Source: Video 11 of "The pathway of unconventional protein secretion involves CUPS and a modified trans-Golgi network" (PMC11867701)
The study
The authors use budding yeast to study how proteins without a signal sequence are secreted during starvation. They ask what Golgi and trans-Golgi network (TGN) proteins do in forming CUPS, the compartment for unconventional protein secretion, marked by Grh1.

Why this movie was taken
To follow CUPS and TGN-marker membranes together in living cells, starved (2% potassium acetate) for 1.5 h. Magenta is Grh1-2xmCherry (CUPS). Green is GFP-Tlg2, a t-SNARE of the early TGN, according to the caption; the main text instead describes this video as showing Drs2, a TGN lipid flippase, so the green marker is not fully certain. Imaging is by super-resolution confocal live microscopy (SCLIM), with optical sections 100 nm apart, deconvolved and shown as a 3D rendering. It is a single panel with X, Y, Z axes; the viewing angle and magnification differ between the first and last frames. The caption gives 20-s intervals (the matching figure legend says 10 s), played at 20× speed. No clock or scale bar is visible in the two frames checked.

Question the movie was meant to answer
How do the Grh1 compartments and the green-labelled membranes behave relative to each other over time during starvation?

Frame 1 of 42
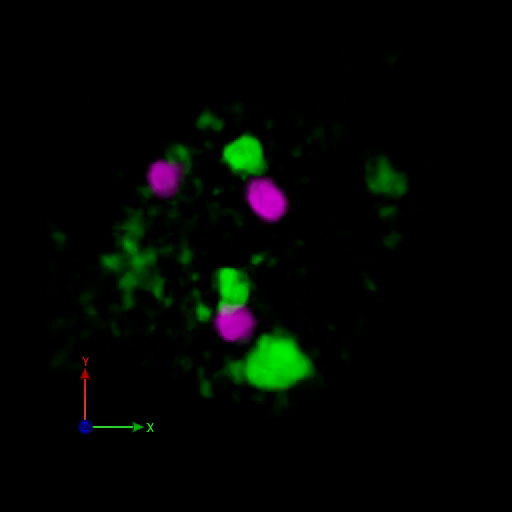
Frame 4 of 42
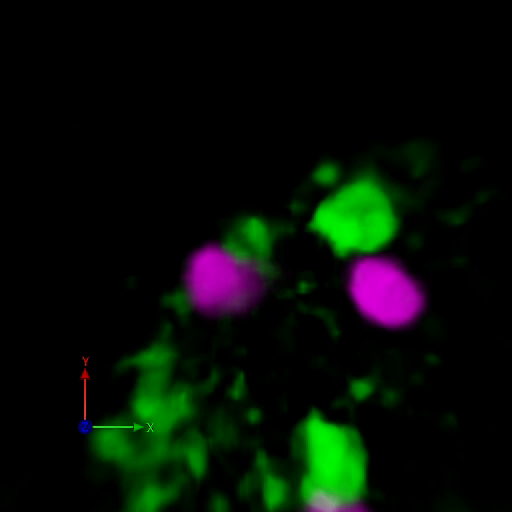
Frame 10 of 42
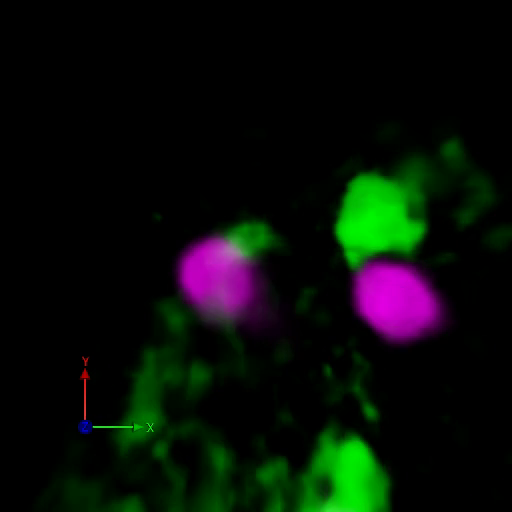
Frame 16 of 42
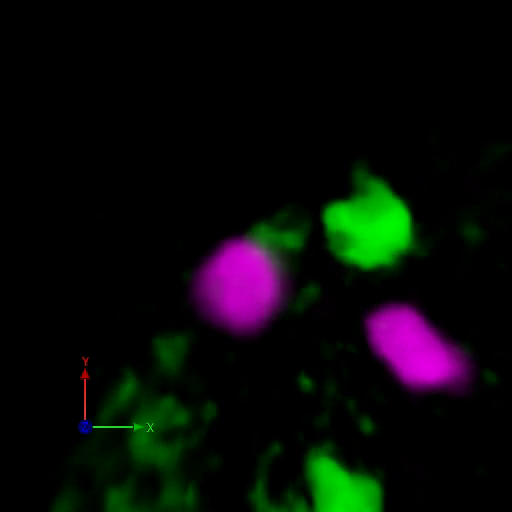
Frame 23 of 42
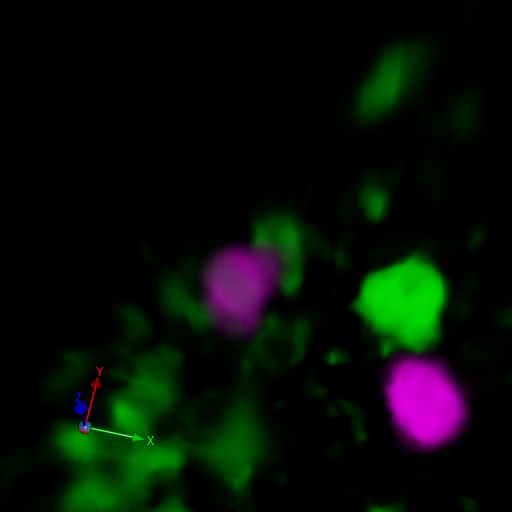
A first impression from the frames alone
Ordered docking: near contact, TGN protrusion, faint strand, broad contact, then clean departure without marker mixing. Frames show the TGN body almost touching the CUPS (8), a narrow gap (9), a small TGN point reaching the CUPS (10), faint TGN signal crossing the gap (11), a broad shared face (12-13) and clear separation (15-16). The side view at the same time points shows the short point (31), the broad face (33-34) and the gap (36), so depth overlap alone cannot explain it. Neither body keeps the other's marker. Inference: the TGN may probe and capture the CUPS with a protrusion, hold it for about two time points (roughly 10-40 s given the interval conflict), then release it. This is contact-and-release behaviour that a static colocalisation measure would miss. It is one event, and crowded neighbours could jostle by chance.

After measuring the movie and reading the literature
Neighbouring compartments touch, then part; docking unproven
In one starving yeast cell, a secretion compartment stays close beside a Golgi-derived body for eight imaged time points and then moves away, but four views of this single event do not support an orderly probe, dock and release sequence.

Starving yeast collect the Golgi protein Grh1 in a compartment called CUPS. The first reader saw a TGN body probe a CUPS with a protrusion, hold it for two time points and release it. The decisive tests, many cells, faster sampling and shuffled pairs, cannot be run here. What follows concerns one event in one pair in one cell.

The bare event is seen. The bodies lie side by side through frame 13 and then part (centre distance 83-97 px, then 105 to 157 px). Neither visibly takes up the other's marker. The CUPS leaves while the TGN body stays.

The order is not supported. The pair is already adjacent one time point earlier, and frame 8 is as close as frames 10 and 12. Videos 13-15 proved to be the same recording turned over: in Video 13 changes of the pair's distance match point for point (0.91, against 0.10 and -0.15 when shifted). There the bodies stay 3-5 px apart at 7 of 7 matching points. In Video 15 overlap peaks at main frame 10, when only a small point was supposed to touch. Against this, apposition is tightest at frame 13, and frames 7, 9 and 11 show gaps of 7-12 px in the main view, so I claim eight points of adjacency, not unbroken contact.

Probing is not supported. A point is seen in frame 10, but protrusions toward the CUPS occur in 2 of 7 frames, against 6 of 7 away; after parting, 3 of 8 against 4 of 8. At a higher threshold the directions are nearly even, and the CUPS may block its own side. The two bodies do not move together, and a random walk with their step size stays seven or more points in 11-13% of runs. Its median stay is only two points, so weak adhesion remains possible. Drift is an inference; the cause is untested.

The paper reports transient CUPS-TGN contacts in general. Fig. 7A uses this recording but follows another CUPS. Fig. S4A labels this CUPS 'Free'. In Video 13 its overlap, 0.012-0.030, is well below that of Contact 1, 0.088-0.257, although in Video 15 it reaches 0.095. Earlier work shows CUPS touching and parting from Snf7 compartments and Grh1 bodies doing so at ER exit sites.

What is left is one side-by-side adjacency that ends, displayed in the paper and of a known kind. It is of low interest without many more events.

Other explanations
1. Weak or transient adhesion without ordered steps, released near frame 14: about 20%. For: 8 adjacent points and no return in 7 later ones, random dwell usually shorter, late tightening, CUPS notched at frame 14 and more elongated afterwards (axis ratio 1.11-1.52 in frames 7-13, 1.50-1.92 in 15-21). Against: unrestrained relative steps, no joint motion, one event. A tether was not tested.
2. Ordered TGN probing, capture and release: about 3%. For: one point in frame 10 seen at two angles and tightest apposition at frame 13. Against: adjacency precedes the point, overlap in Video 15 peaks with the point, protrusions do not favour the CUPS.
3. Depth projection or rendering artefact for the adjacency and parting as a whole: about 2%; four viewing directions agree. The finer 'strand' and 'face' stages are changes of a few pixels (about 15 nm each from the Video 13 grid, perspective uncertain) in deconvolved, contrast-scaled renderings. Gap size depends on threshold and rendering, so these stages cannot be trusted.
4. Duplicated frames or whole-field drift: excluded for frames 7-21 (every frame differs; the TGN body and first CUPS stay while the second CUPS leaves).

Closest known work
PMC11867701 (source, opened): shows this same pair and reports transient CUPS-TGN contacts and tubule insertion as a class; labels this CUPS 'Free' and gives no contact-release sequence for it.
PMC4868542 (opened), nearest earlier paper: Grh1 CUPS and Snf7 compartments are mostly separate and periodically contact and/or coalesce; between 1 and 2.5 h of starvation they overlapped 17 times in 62 cells, for 10-20 s. Same touching and parting of CUPS; the partner is Snf7, not TGN, and the overlaps are shorter.
PMC10950332 (opened): Grh1 puncta approach ER exit sites, associate for 2-3 s and dissociate ('hug-and-kiss'), by SCLIM. Same marker and method; different partner and duration.
PMC7322076 and PMC7202783 (search listings only): capture and release of plant ER exit sites by Golgi; recycling endosomes leaving and rejoining Golgi stacks. Different organisms.
LEFT AS NEW: only the undescribed departure of one adjacent pair, with no mechanism shown.

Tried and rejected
- Ordered approach, by edge gap at four thresholds in the main movie and by gap or overlap in Videos 13-15: no order, though some late tightening.
- Protrusions directed at the CUPS at intensity 30, 60 and 100: no preference for it; away and one side favoured at 30 and 60, nearly even at 100.
- Coupled motion as a sign of tethering: not found, only six steps.
- Videos 13-15 as independent repeats: rejected.
- Overlap as a clean separator of this pair from Contact 1: it separates them in Video 13 at every matched state (.012-.030 against .088-.257, states 0-7) and in Video 14 (.009-.050 against .064-.251). In Video 15 this pair reaches .095, inside Contact 1's range in the other views; Contact 1 was not measured there.
- Video 12 overlap judged by eye only.
- The main side view cuts off part of the second CUPS, so its centre distances were not used.
- Not possible here: shuffled-pair statistics, finer time sampling, raw 3D surface distances.

